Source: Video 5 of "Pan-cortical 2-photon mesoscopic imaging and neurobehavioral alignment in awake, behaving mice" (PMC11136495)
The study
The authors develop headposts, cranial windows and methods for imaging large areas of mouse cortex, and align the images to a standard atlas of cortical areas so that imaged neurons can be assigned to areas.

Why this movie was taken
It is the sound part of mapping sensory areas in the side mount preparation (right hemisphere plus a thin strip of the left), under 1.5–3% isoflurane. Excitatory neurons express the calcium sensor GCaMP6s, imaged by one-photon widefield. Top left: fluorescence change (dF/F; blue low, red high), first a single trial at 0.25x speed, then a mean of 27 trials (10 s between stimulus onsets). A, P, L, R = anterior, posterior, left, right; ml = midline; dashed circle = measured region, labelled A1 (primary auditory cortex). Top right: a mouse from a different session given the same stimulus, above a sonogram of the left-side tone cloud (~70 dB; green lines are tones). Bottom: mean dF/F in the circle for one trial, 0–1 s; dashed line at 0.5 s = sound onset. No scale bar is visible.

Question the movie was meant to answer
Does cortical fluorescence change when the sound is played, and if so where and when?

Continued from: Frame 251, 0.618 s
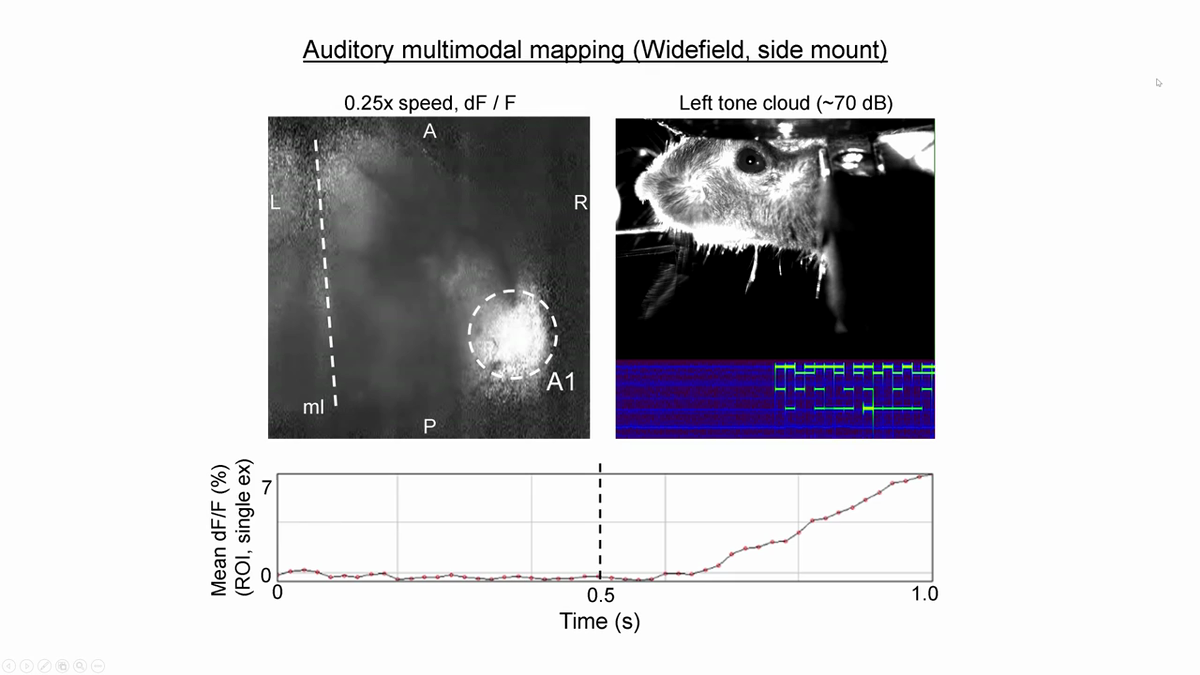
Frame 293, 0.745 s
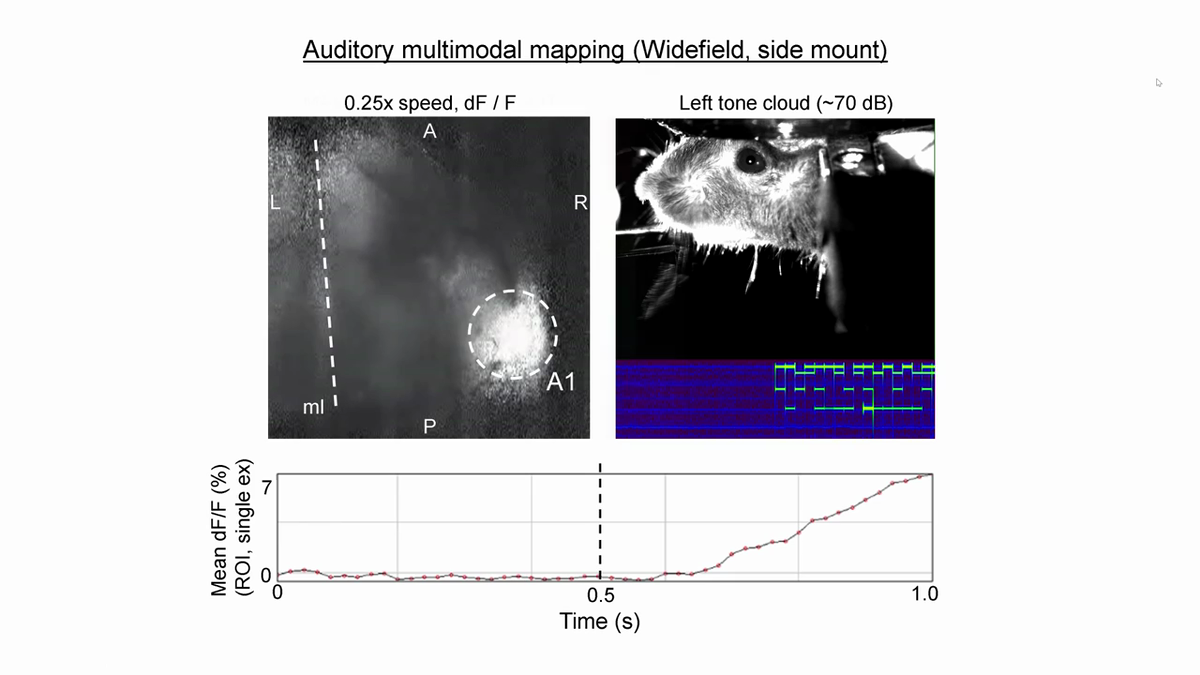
The cortex shows no new activity: the map, the tones and the completed trace are all held at the end of the trial, so the steady brightness in A1 does not show that its neurons kept firing. Because the trace stops while GCaMP6s fluorescence is still rising, half a second after sound onset, neither the peak nor the decay of this response was captured.

The held map does show how the response is distributed. A1 is by far the strongest site, but the signal is uneven within the circle, dimmer toward its medial and posteromedial edge, and grainy brightness spills past its posterior border. The spill could be neighbouring auditory fields, which are also sound-driven in other mouse work, or scattered light. The core is close to the top of the display range, so any separate frequency-tuned patches are hidden. Outside A1, the anterior midline and anteromedial foci are the clearest, with a weaker, diffuse elevation over posteromedial cortex on both sides of the midline. Whether any of these belong to the sound response needs the 27-trial mean.

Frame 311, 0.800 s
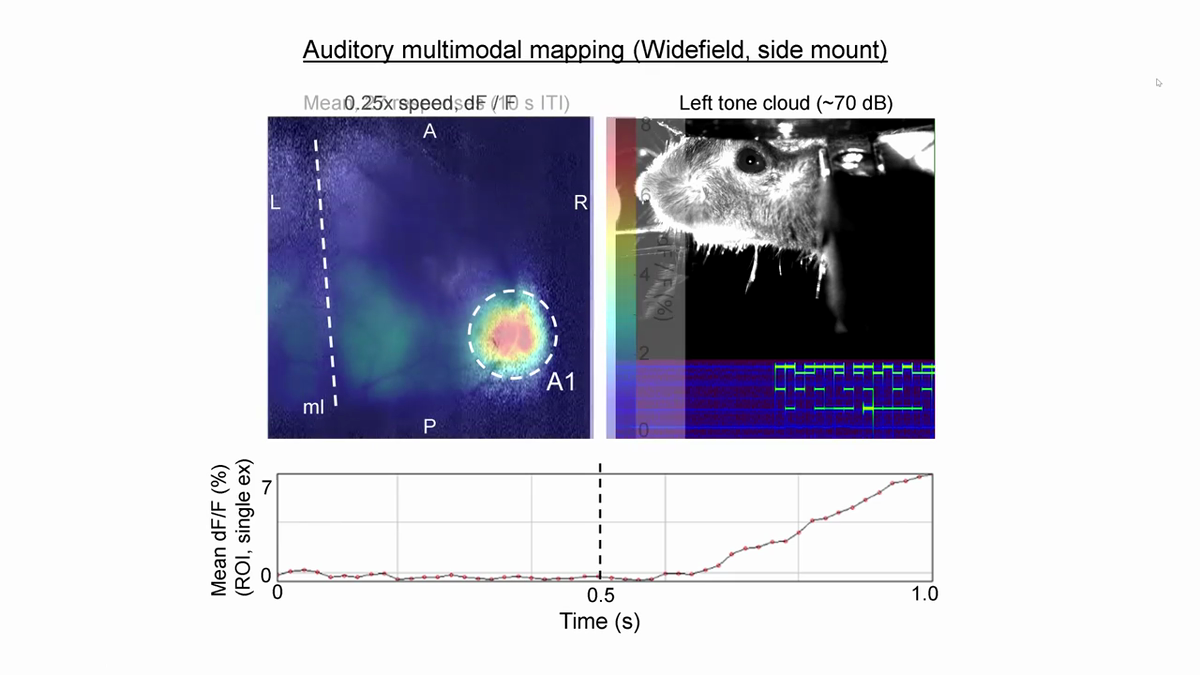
Averaging now shows that A1's response to the tone cloud recurs across trials: the emerging 27-trial mean peaks inside the same circle as the single trial. A coincidental isoflurane burst would tend to average out, so sound-locked auditory drive is now the stronger explanation, although a burst that the sound itself triggers would also survive averaging. The signal falls off smoothly toward the circle's edge, as expected from a densely driven core blurred by scattered light and trial averaging.

The mean also reveals a weaker, broad patch between A1 and the posterior midline, faintly continuing across it. The same tissue had risen diffusely at the end of the single trial, and here it stands out as a bounded patch. It extends from beside the midline about halfway to A1, more medial than the focus driven by visual stimulation in another mouse mapped the same way, so it is probably retrosplenial and medial visual cortex. Corticocortical input or a sound-triggered slow wave could recruit it; blood-flow effects or a few large bursts remain possible.

The anterior and anteromedial patches look like fading remnants of the single trial, so they may not be consistently evoked. The two maps are still blended, so the gradual brightening is not neural timing and amplitudes cannot yet be read.

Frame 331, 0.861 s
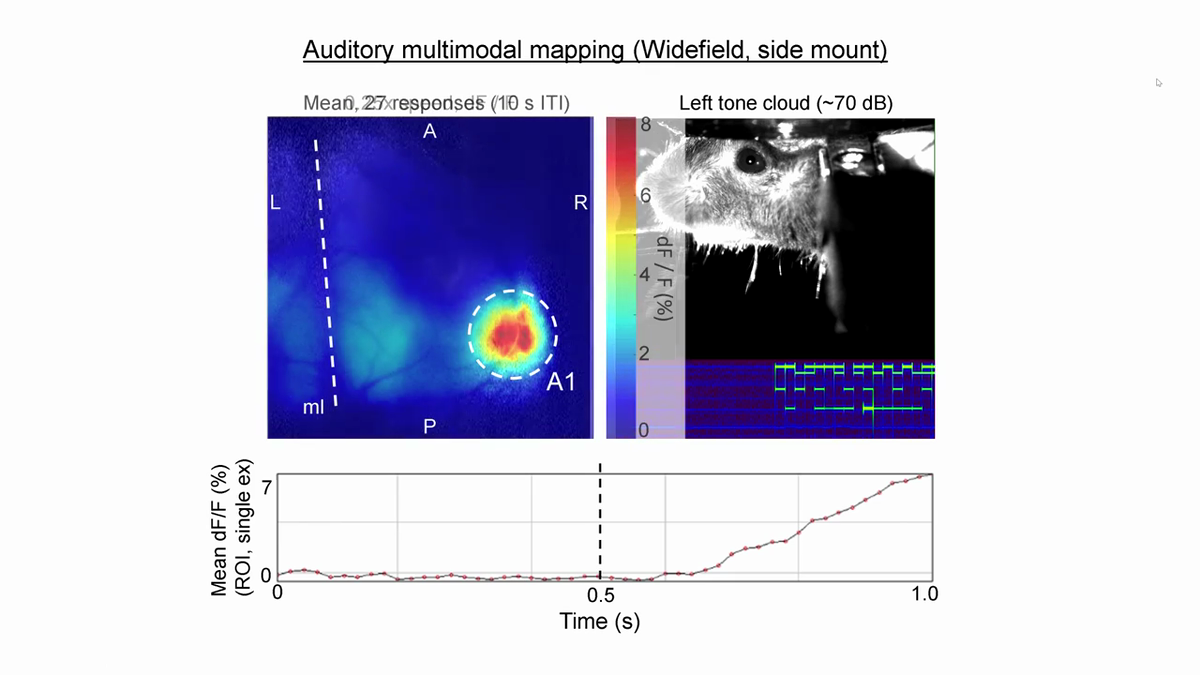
A1 carries the strongest repeatable response to the tone cloud: in the nearly resolved 27-trial mean, its core reaches roughly 7–8% dF/F, falling to about 2–4% at the circle's edge. The circle's average therefore lies well below the nearly 8% reached by the single trial, which may have been a strong response, or the mean may cover a different time window.

The core is split into lobes by thin curved lines that were not visible earlier in the blend. Surface vessels crossing A1 are the likeliest cause, since they hold no GCaMP6s and absorb light; separate frequency-tuned patches remain possible.

The posteromedial patch sits near 2%, with darker vessel-like branches through it, so the signal comes from the cortex beneath. Recurrent recruitment by sound is plausible, but blood flow could contribute. The anterior and anteromedial patches fade with the single trial, supporting trial-specific activity there. The blend still shows no neural timing.

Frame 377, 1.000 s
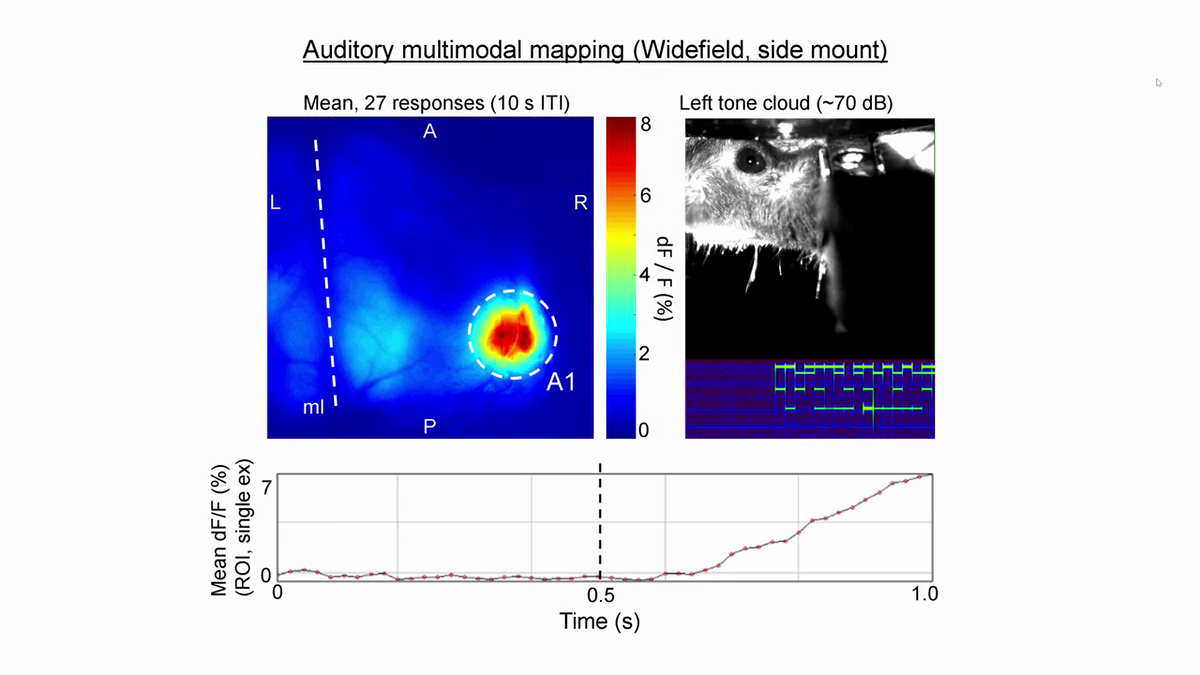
A1 responds to the tone cloud reproducibly and locally: in the fully resolved 27-trial mean, its core reaches about 7–8% dF/F and falls to roughly 2–3% at the circle's edge, while anterolateral cortex stays near zero. The circle averages about 4.2%, little more than half the single trial's final value. The focus fits auditory thalamic input exciting A1 neurons rather than a uniform wave under isoflurane. Thin lines still divide the core, as fixed surface vessels would.

The grainy spill behind A1 is largely gone, so it was probably specific to that trial, as noise or activity, more than a steady response of neighbouring auditory fields. The anteromedial patch leaves no distinct trace (about 0.4%), and only a very weak rise (about 0.6%) remains along the anterior midline.

The posteromedial patch persists at about 2.2%, with about 1.4% across the midline. Weaker recruitment, probably of retrosplenial and medial visual cortex, therefore appears to accompany the sound. In mice under deep isoflurane, sound evokes bursts in visual cortex after 160–200 ms, thought to spread from A1 (PMC3504086); something similar could happen here, though blood flow or a few large bursts could contribute.

The mean is a still map, so response timing rests on one trial: a clear climb about 0.15 s after onset, with no decay captured.

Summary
The auditory pathway carries the left-side tone cloud, largely across the midline, to the auditory thalamus. Thalamic axons excite right A1 neurons, whose calcium entry brightens GCaMP6s. Until sound onset at 0.5 s on the trial clock, A1 fluorescence stayed within about 0.5% of zero, with ripples every 0.11 s that were shared by much of the cortex and are probably the pulse. It stayed flat for almost 0.1 s more, edged up near 0.6 s, climbed clearly from about 0.65 s, reached roughly 4% by 0.83 s and nearly 8% at 1.0 s. The delay fits spiking within tens of milliseconds, known from other work, plus slow GCaMP6s build-up. The response began within A1; from about 0.85–0.9 s weaker signal joined anteromedial to A1, along the anterior midline, and diffusely in posteromedial cortex on both sides. The 27-trial mean then showed an A1 core of 7–8% (about 4.2% averaged over the circle), a posteromedial patch near 2%, and little of the anterior patches. The earliest frames were only display fade-in and carry no biology.

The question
Yes: cortical fluorescence rises after the sound, most strongly in A1. The movie answers "whether" and "where" clearly, and "when" partly. The 0.206 s frame shows the flat pre-sound baseline, 0.333 s the early rise confined mainly to A1, and 0.745 s the completed trace with its onset line. The 1.000 s frame shows that the A1 focus recurs on average, which makes a coincidental isoflurane burst unlikely, although a burst triggered by the sound would also recur. Timing rests on one trial that ends while the signal is still rising, so peak and decay are missing. The mean is a still map with no stated time window, no trial spread and no silent control.

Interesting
1. The averaged posteromedial patch, with a fainter counterpart across the midline, rose late in the single trial too. By position it is probably retrosplenial and medial visual cortex. Under deep isoflurane, sound evokes bursts in mouse visual cortex 160–200 ms after onset, absent in light anaesthesia (PMC3504086), so a sound-triggered wave spreading from A1 is a good candidate. I am fairly sure the patch is real, but unsure of its cause. Atlas alignment, silent trials, haemodynamic correction and awake recordings would test it.

2. A1's fluorescence ramps for about 0.35–0.4 s with no decay. Its shoulder near 0.72–0.79 s is probably the pulse rhythm, since the same ripple precedes the sound and runs through tissue outside A1. The ramp itself could be continued firing to successive tones, a prolonged burst, or GCaMP6s summing calcium from an early burst. Confidence in choosing among these is low, from one trial. Comparing a single tone with clouds of different lengths, alongside electrode and pulse recordings, would separate them.

3. The late anterior midline and anteromedial foci in the single trial, which reached roughly 2–4%, are nearly absent from the mean. They lie roughly where whisker touch drives cortex in the same mouse's whisker session, so they probably are somatosensory and motor areas joining in on some trials only. Spread beyond A1 may vary with anaesthetic state. Confidence is low, because the mean's time window may differ and the sessions were compared only by eye. Trial-by-trial maps sorted by pre-sound activity, or by isoflurane dose with EEG, would test this.

